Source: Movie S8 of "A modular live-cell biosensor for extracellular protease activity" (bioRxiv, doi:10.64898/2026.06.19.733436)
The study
The authors build a genetically encoded sensor for proteases acting outside the cell. It is a membrane-spanning protein based on neuregulin, with a bulky extracellular domain (ECD), a protease cleavage site, a transmembrane segment that γ-secretase can cut, and a tagged intracellular domain (ICD). The location of the ICD tag in the cell is the readout.

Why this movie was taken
It tests versions of the sensor with different ECDs and ICD tags. All carry the TEV protease site; 20 U recombinant TEV protease is added at time 0. Cells are human HEK293T (line inferred from the methods), imaged live by spinning-disk confocal. Only the ICD channel is shown, in greyscale. Six panels, left to right (ECD/ICD): mEGFP/FusionRed (FR), SEAP/FR, SEAP/mClover, mEGFP/HaloTag (labelled with JFX554 dye), then a separate group, SEAP/mTagBFP and SEAP/miRFP. The left group's clock runs from -10 to 94 min, about 2 min per frame; the right group has its own clock and is blank by the last frame. Scale bars 10 µm.

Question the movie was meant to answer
How does the distribution of the ICD tag in the cells compare before and after protease addition, and does it depend on which ECD and ICD are used?

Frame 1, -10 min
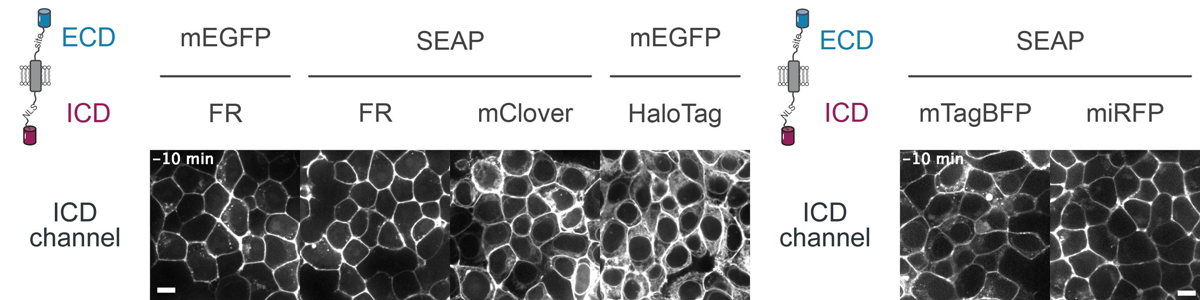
These HEK293T cells carry a largely intact, uncleaved sensor at their surface, a synthetic version of the two-step proteolysis that neuregulin and Notch undergo. In other work, γ-secretase accepts mainly membrane proteins with short extracellular stubs, because its nicastrin subunit excludes bulky ones (PMC6756091). The mEGFP or SEAP ectodomain should therefore protect the sensor until TEV protease, which stays outside the cell, cuts its site. γ-Secretase could then cut the transmembrane segment, freeing the ICD, whose nuclear localisation signal (drawn in the schematic) would let importins carry it into the nucleus. The experiment asks whether this relay works regardless of which ECD and tag are attached.

Ten minutes before protease, all six versions hold the ICD mainly at the plasma membrane, tracing the borders where neighbouring cells touch. Most nuclei are dark, most clearly in the HaloTag cells and the lower-expressing mClover cells, so little ICD has been released. Because the NLS is already present, the membrane anchor must be what keeps the tag out. Background release is not zero, though: a few high-expressing FR cells already hold faint nuclear signal, and in one mEGFP/FR cell it picks out a nucleolus-like body, as freed ICD might. HaloTag cells also hold much ICD in the cytoplasm around the nucleus, and some mClover and mTagBFP cells show internal signal or puncta, probably sensor in the secretory pathway or endosomes, where added TEV would not readily reach it.

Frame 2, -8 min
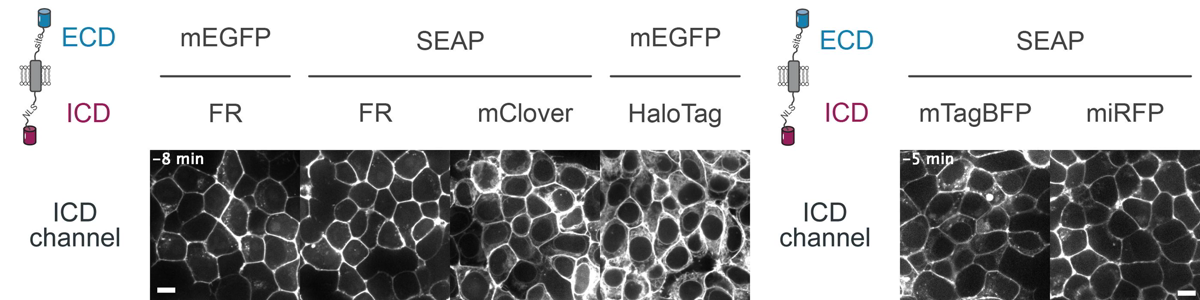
The sensor stays intact in all six versions: with no TEV protease present, the ICD remains on the plasma membrane and the nuclei gain no visible signal over 2 min in the left group and 5 min in the mTagBFP and miRFP cells, whose own clock reads -5 min. The few FR nuclei that already held faint ICD do not brighten either, so their signal was probably released slowly before the recording, by the cells' own proteases or from sensor lacking its ectodomain. Any continuing leak is too slow to show over so short a time.

What does move is the internal pool. In the mTagBFP cells, puncta beside the nucleus rearrange between frames while the surface outline persists, and a perinuclear cluster in one miRFP cell changes shape. These are probably endosomes or Golgi-derived carriers trafficking sensor to and from the surface. Because the neighbouring nuclei gain nothing, this traffic does not appear to release ICD on this time scale.

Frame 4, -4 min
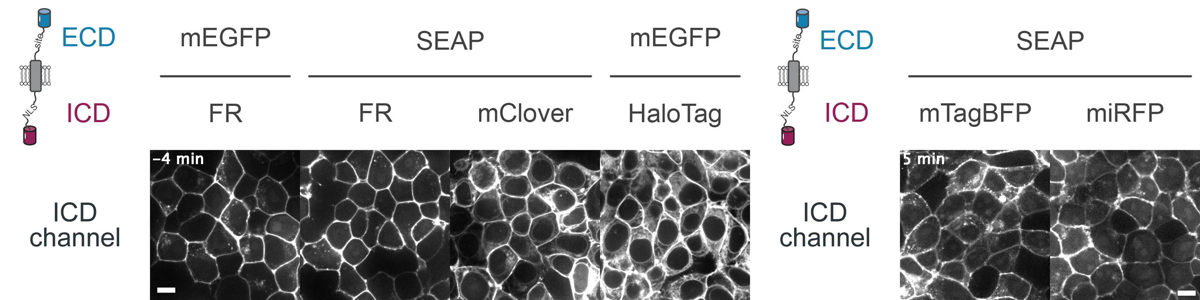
The relay appears to be starting in the mTagBFP and miRFP cells, whose own clock has passed TEV addition and reads 5 min. Their nuclei now hold faint ICD signal, typically about a third brighter than before protease and clearest in a cluster of miRFP cells, while weakly expressing or non-expressing neighbours stay dark, so general haze is an unlikely cause. Probably TEV has removed SEAP from some surface sensors, γ-secretase has cut the remaining stubs, and importins are carrying freed ICD into the nucleus. Several miRFP nuclei already show brighter nucleolus-like bodies, which favours true nuclear ICD over membrane seen out of focus. Most ICD still outlines the plasma membrane, so only a small part has been released.

At 0 min, focus slipped to the cell surface, exposing sensor in fine, filopodia-like projections rather than any sudden redistribution. The focal plane has not fully matched since, so the size of the rise is less certain than its presence.

The four left-hand versions, still at -4 min without TEV, keep their membrane ICD and gain none in the nucleus, as expected of intact sensor.

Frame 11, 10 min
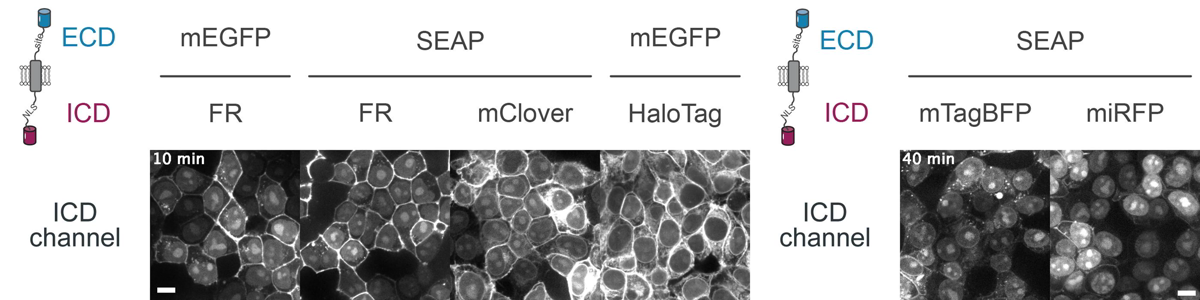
All six sensors now release ICD into the nucleus, so the relay works with either ectodomain and every tag tested. In the left-hand group, FR nuclei rise from 2 to 4 min after TEV, as focus recovers, and by 10 min most FR and mClover nuclei clearly hold ICD. Their membranes remain outlined, so cleavage is incomplete. HaloTag nuclei respond too, typically doubling in brightness since before TEV, but they are still outshone by their cytoplasm, so the eye reads them as dark. Their problem is contrast more than release: mEGFP/FR shares that ectodomain and looks clean, so the likely cause is the large perinuclear sensor pool, probably in the ER and out of TEV's reach. A few large, bright HaloTag cells do gain little so far.

At 40 min on their own clock, mTagBFP and miRFP cells have lost most of their surface outline while their nuclei brighten progressively, confirming the early rise noted at 5 min. This reciprocal change fits membrane release followed by import. Bright intranuclear bodies are probably nucleoli, where a basic NLS could bind RNA or nucleolar proteins, as basic clusters do in ribosomal protein L22 (PMC2668802). mTagBFP puncta persist, consistent with protected internal sensor.

The surge at 0 min was a focus disturbance around TEV addition.

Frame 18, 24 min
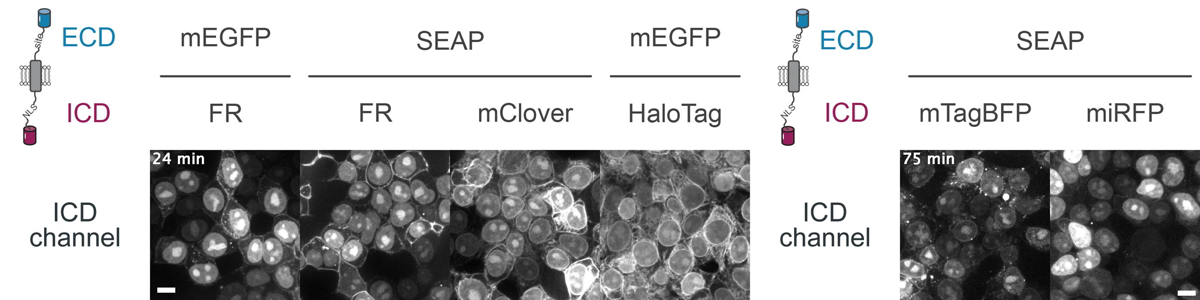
Surface sensor is now being converted to nuclear ICD in the left-hand group, with membrane loss and nuclear gain progressing together from 10 to 24 min. In mEGFP/FR cells most outlines have faded while nuclei and their nucleolus-like bodies brighten close to a maximum. SEAP/FR follows the same course, though a few cells keep strong outlines, perhaps because they cleave more slowly. mClover nuclei also fill, but several high expressers retain membrane ICD. Many HaloTag nuclei now match or exceed their cytoplasm, partly because they gained ICD and partly because the membrane signal around them fell; some larger, brighter cells still have nuclei darker than their cytoplasm.

By 75 min on their own clock, most mTagBFP and miRFP nuclei change little, suggesting the surface supply is nearly spent; a few miRFP nuclei still brighten, one while shrinking. Cell division now takes over in some miRFP cells. One nucleus gives way between 45 and 50 min to a faint disc filling the rounded cell, and a brighter neighbour does the same between 50 and 55 min. Nuclear envelope breakdown would disperse soluble ICD in just this way. By 70 to 75 min part of the neighbour's ICD forms a bar across the cell, the shape of a metaphase plate, so some ICD probably stays on the chromosomes; the first cell shows a fainter band at 60 to 70 min. A third nucleus disperses at 75 min.

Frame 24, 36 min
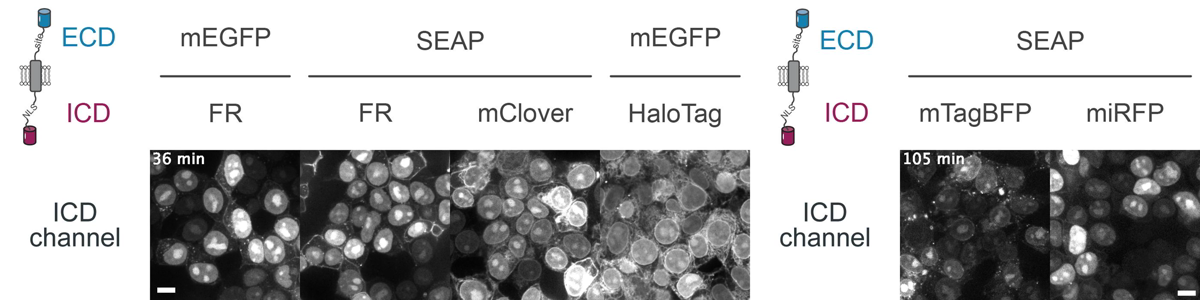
Nuclear ICD is levelling off in mEGFP/FR cells and still rising in the slower SEAP/FR cells as both run short of surface sensor. From 24 to 36 min the remaining FR outlines thin, even in SEAP/FR cells that lagged, so those cells were slow rather than resistant. HaloTag nuclei now stand out more evenly from their cytoplasm. Among the mClover high expressers, the cell at the lower edge and a rounded cell keep clear outlines, but in the brightest adjoining pair the surface outline is now thin and most non-nuclear ICD hugs the nuclei, as expected of sensor in the ER or Golgi rather than at the surface.

By 105 min on their own clock, most miRFP nuclei hold their ICD and nucleolus-like bodies, including one that changes from a teardrop to a rod. mTagBFP nuclei lose about a quarter of their signal from 75 min while the puncta fade less, so bleaching alone fits poorly; ICD turnover or focus drift may contribute.

Mitosis is now clear in the miRFP field. In the bright cell the bar shifts at 90 min, appears as two separated bands at 95 min and lies in two smaller cells by 100 min, the sequence of anaphase and cytokinesis. Much ICD still fills those cells' cytoplasm, so reimport is incomplete. The first disc becomes two-lobed at 80 min and separates into two bodies by 85 min, probably daughters. The third cell is a faint disc by 80 min.

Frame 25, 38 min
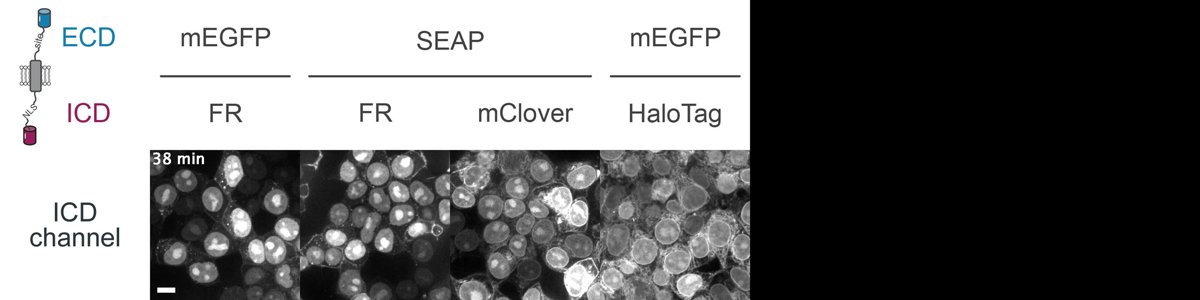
The four left-hand versions barely change over these 2 min. FR and mClover nuclei hold their ICD and nucleolus-like bodies, HaloTag nuclei stay filled, and the brightest mClover cell at the lower edge still carries a clear membrane outline, while the bright adjoining pair holds mainly perinuclear ICD. Release is therefore now slow compared with the first 10 to 24 min after TEV. This is expected if most of the accessible surface sensor has already been cut, so that further release probably depends on the remaining membrane pool and on newly delivered sensor.

The mTagBFP and miRFP recording has ended, so its blank panels say nothing about those cells. Their last view, at 105 min, showed ICD mainly in the nuclei with little surface outline, although mTagBFP signal was dim and kept some puncta, and the dividing miRFP cells had spread their ICD through the cytoplasm. SEAP sensors with these two tags therefore completed most of the visible membrane-to-nucleus shift. Whether the miRFP daughters would reimport their ICD, and why mTagBFP dimmed, the recording ended too early to show.

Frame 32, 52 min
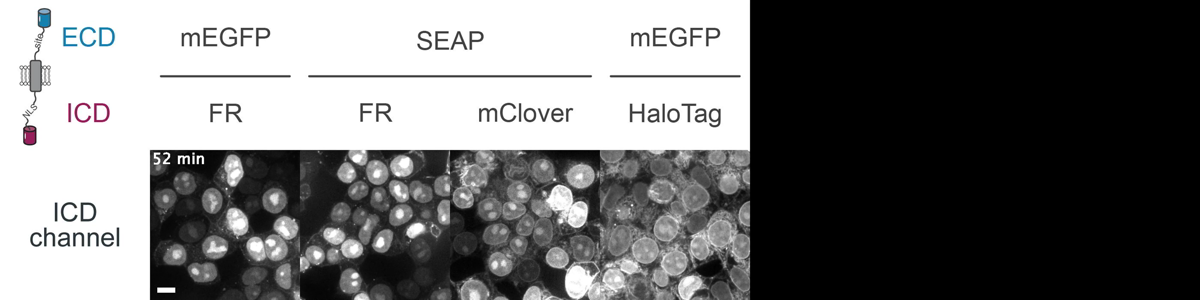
The relay is now in its slow tail, with the last surface sensor being used up in the cells that lagged. The clearest case is SEAP/FR, where a thick membrane fragment left at 38 min thins to small remnants by about 46 min, and a nearby loop and the outline around a lower cell group also fade. Cleavage probably explains the general loss, although the fragment also changes shape, so retraction or movement out of focus could contribute.

The bright mClover pair shows the same trend: its thin remaining outlines weaken while its nuclei stay very bright. The lower-edge cell keeps a thinner outline as its nucleus goes on brightening to the display limit, so it is still converting sensor. This supports slow processing of a large supply rather than resistance to TEV. Most FR nuclei change little, and even the slowest HaloTag nuclei now reach the brightness of their cytoplasm, so import has largely run its course and released ICD is retained.

In one pair of SEAP/FR nuclei, one shrinks and dims while its neighbour brightens. Drift through the focal plane is more likely than ICD export.

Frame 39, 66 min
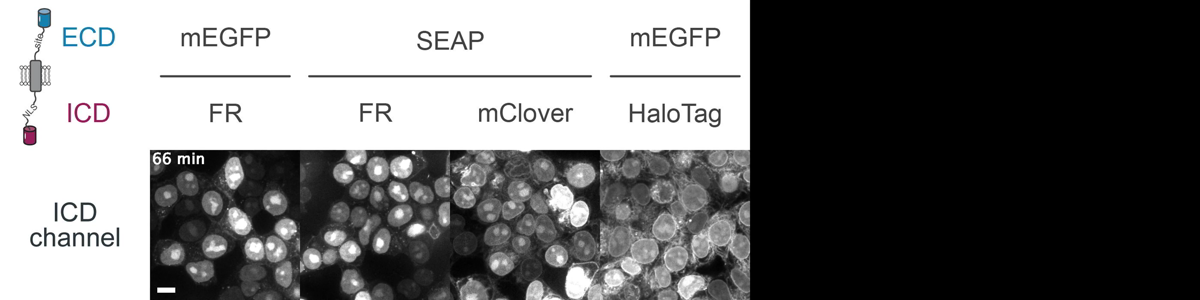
The relay has reached a near-plateau. From 52 to 66 min the FR nuclei with either ectodomain, and most mClover nuclei, hold their ICD and nucleolus-like bodies with little net change, so release and import have almost stopped and freed ICD is being retained. A faint membrane loop survives in SEAP/FR, and the brightest mClover cell at the lower edge still has a surface outline, so cleavage is not quite complete.

The remaining non-nuclear mClover is largely internal. Bright clumps beside the two high-expressing nuclei shift shape but persist, and many nuclei carry a thin rim. The rim is probably new sensor in the ER, which is continuous with the nuclear envelope and out of TEV's reach. HaloTag cells likewise keep rims and cytoplasmic signal, so their nuclear contrast stays lower than in FR cells.

One mClover nucleus looks nearly uniform at 52 min and shows distinct bright bodies again by about 60 min. It had such bodies at 24 and 36 min, so its nucleoli have most likely turned or moved back into focus rather than newly taken up ICD.

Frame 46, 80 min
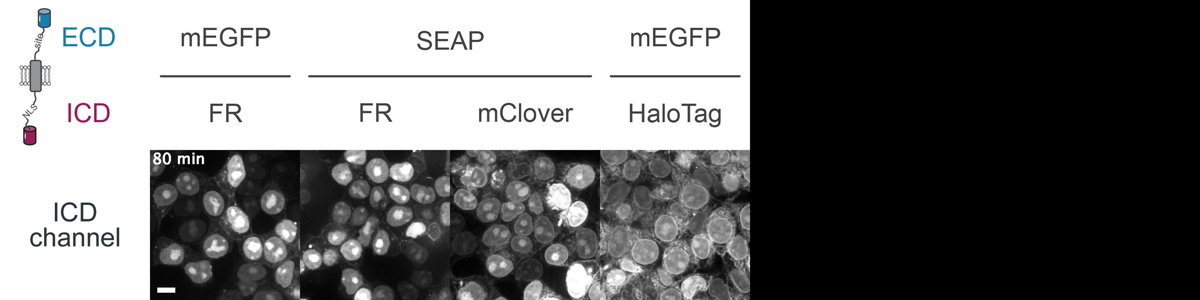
The relay stays at its plateau: from 66 to 80 min the FR nuclei with either ectodomain, and most mClover nuclei, keep their ICD and nucleolus-like bodies. Freed ICD is therefore being retained rather than exported or rapidly degraded, although slow turnover balanced by residual release would look the same. The SEAP/FR membrane loop is dimmer but still present, and the brightest mClover cell at the lower edge still has a surface outline, so a little sensor remains uncut or is being replenished.

The internal pool is still being reshaped. Beside the two high-expressing mClover nuclei, one clump gathers closer to its nucleus and the other narrows into a finger-like extension; both persist, as expected of sensor in Golgi or endosomal membranes that TEV cannot reach. HaloTag nuclei remain filled with distinct rims. One rounded HaloTag cell has its internal sensor pushed into a ring around a cleared centre; the ring breaks into granules by 76 min and the cell elongates by 80 min. This may be a mitotic cell whose ER is displaced by the spindle, but no plate or daughters are resolved.

In one mClover nucleus, an irregular bright body rounds up and briefly shows a dark centre. Probably this is a nucleolus changing shape or rotating, with ICD still bound.

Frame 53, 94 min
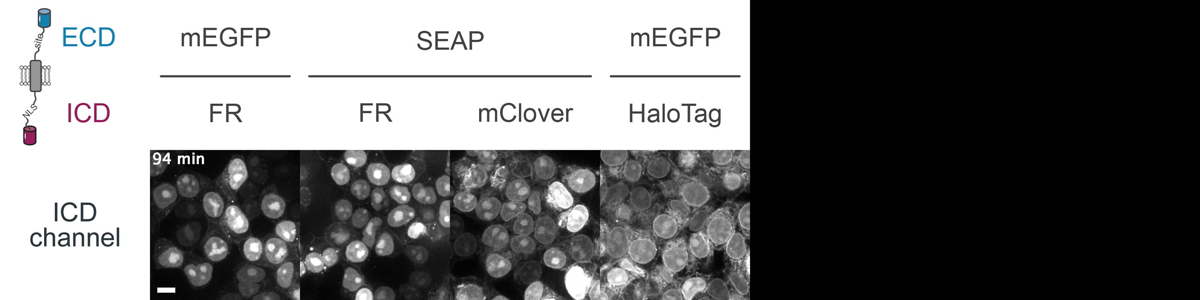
By 94 min the relay remains at its plateau. FR nuclei with either ectodomain retain ICD and nucleolus-like bodies, and mClover and HaloTag cells keep filled nuclei alongside internal sensor. All six versions thus moved ICD from membrane to nucleus after TEV, so neither ectodomain nor tag is decisive; they differ mainly in how much non-nuclear sensor blurs the contrast, although expression level also varies.

One SEAP/FR cell departs from this. Its compact nucleus, with a bright nucleolus-like body, is still intact at 92 min, but by 94 min it has become a dim, ragged patch within a rounded cell outline, while neighbouring nuclei stay sharp. This is probably mitotic entry: the patch resembles the dividing miRFP cell just after its nucleus dispersed, as nuclear envelope breakdown would let soluble ICD spread through the cell while some remains on chromosomes. Only the last frame shows it, so damage or local defocus remains possible.

Another small SEAP/FR profile, which earlier carried a bright membrane loop, now shows a ring of dots that was building by 88 min. Its last sensor may have gathered into vesicles, or puncta around its nucleus may have come into focus.

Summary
The HEK293T cells hold an engineered, neuregulin-based sensor whose NLS-bearing ICD is kept out of the nucleus by its membrane anchor. TEV should remove the bulky ECD, letting γ-secretase cut the remaining stub and importins carry the freed ICD inward. The movie shows only the ICD's relocation; the intermediate steps are inferred from design and other work.

From -10 min to TEV addition, the ICD outlined cell borders and most nuclei stayed dark, although a few high-expressing FR cells already held faint nuclear ICD and HaloTag cells held much internal sensor. FR nuclei rose from 2 to 4 min. Nuclei in all four left-hand versions were typically half filled by about 8 to 12 min; most mEGFP/FR nuclei were near plateau by 24 min and SEAP/FR nuclei somewhat later. Many HaloTag nuclei matched their cytoplasm by 24 min, the slowest by about 52 min. Membrane outlines faded as nuclei brightened, with slow clearance in some SEAP/FR cells and mClover high expressers. Nuclear ICD remained to 94 min. On their own clock, mTagBFP and miRFP nuclei showed faint ICD at 5 min, were about half filled by 15 to 20 min and clearly filled by 40 min; mTagBFP had dimmed by 105 min, while some miRFP cells divided and spread their ICD through the cell.

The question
The movie answers the main question clearly: in all six versions, ICD moves from mainly membrane to largely nuclear after TEV. Compare -10 min with 36, 66 and 94 min on the left, and -10 with 40 min on the right. The direction of the shift therefore depends on neither the ECDs nor the tags tested.

Whether they alter its speed or extent is answered only partly. Half-fill times overlap among the four left-hand versions, including the two FR versions that differ in ECD. HaloTag looks slower mainly because bright cytoplasm masks its filling nuclei, although a subset of large, bright cells does lag to about 20 min. Expression varies, bright FR and mClover nuclei reach the display limit, and the right-hand group is a separate recording, so small differences should not be ranked. This movie has no control, but the same study's other movies supply them for mEGFP/FR: ICD stays on the membrane with PBS or without the TEV site (Movie S5), and under γ-secretase inhibitors surface mEGFP is lost while the ICD stays at the membrane (Movie S6). Both cuts are thus needed there; for the other tags this is inferred.

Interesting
1. Freed ICD concentrates in nucleolus-like bodies, clearest with FR and miRFP. A basic NLS may bind nucleolar RNA or proteins, as basic clusters do in ribosomal protein L22 (PMC2668802) and arginine-rich motifs do with NPM1 (PMC4786410). Retention is long but not permanent: in the washout movie (S7), nuclear FR fades over several hours. I am fairly confident of the location, less of the cause. Co-label with fibrillarin or NPM1, mutate the NLS, and measure FRAP.

2. Internal sensor persists after the surface clears: mClover clumps, mTagBFP puncta, and rims in HaloTag cells. Secretory sensor beyond TEV's reach could limit contrast and resupply the surface. I am moderately confident; some rim signal could be freed ICD. Use ER, Golgi and endosome markers, surface-label the ECD, and block export with brefeldin A.

3. Mitosis redistributes freed ICD. One miRFP nucleus dispersed at 50 to 55 min, part of its ICD formed a metaphase-like plate by 70 to 75 min, and two bands at 95 min became two cells by 100 min. A second miRFP cell dispersed at 45 to 50 min and separated in two by 85 min, and a third dispersed at 75 min; a SEAP/FR nucleus probably began the same at 94 min. Dispersal makes a responding cell resemble a non-responder, so nuclear scoring should exclude mitotic cells. I am confident of the first division, less of the others. Image longer with labelled histone H2B to confirm chromosome binding and time reimport into daughters.

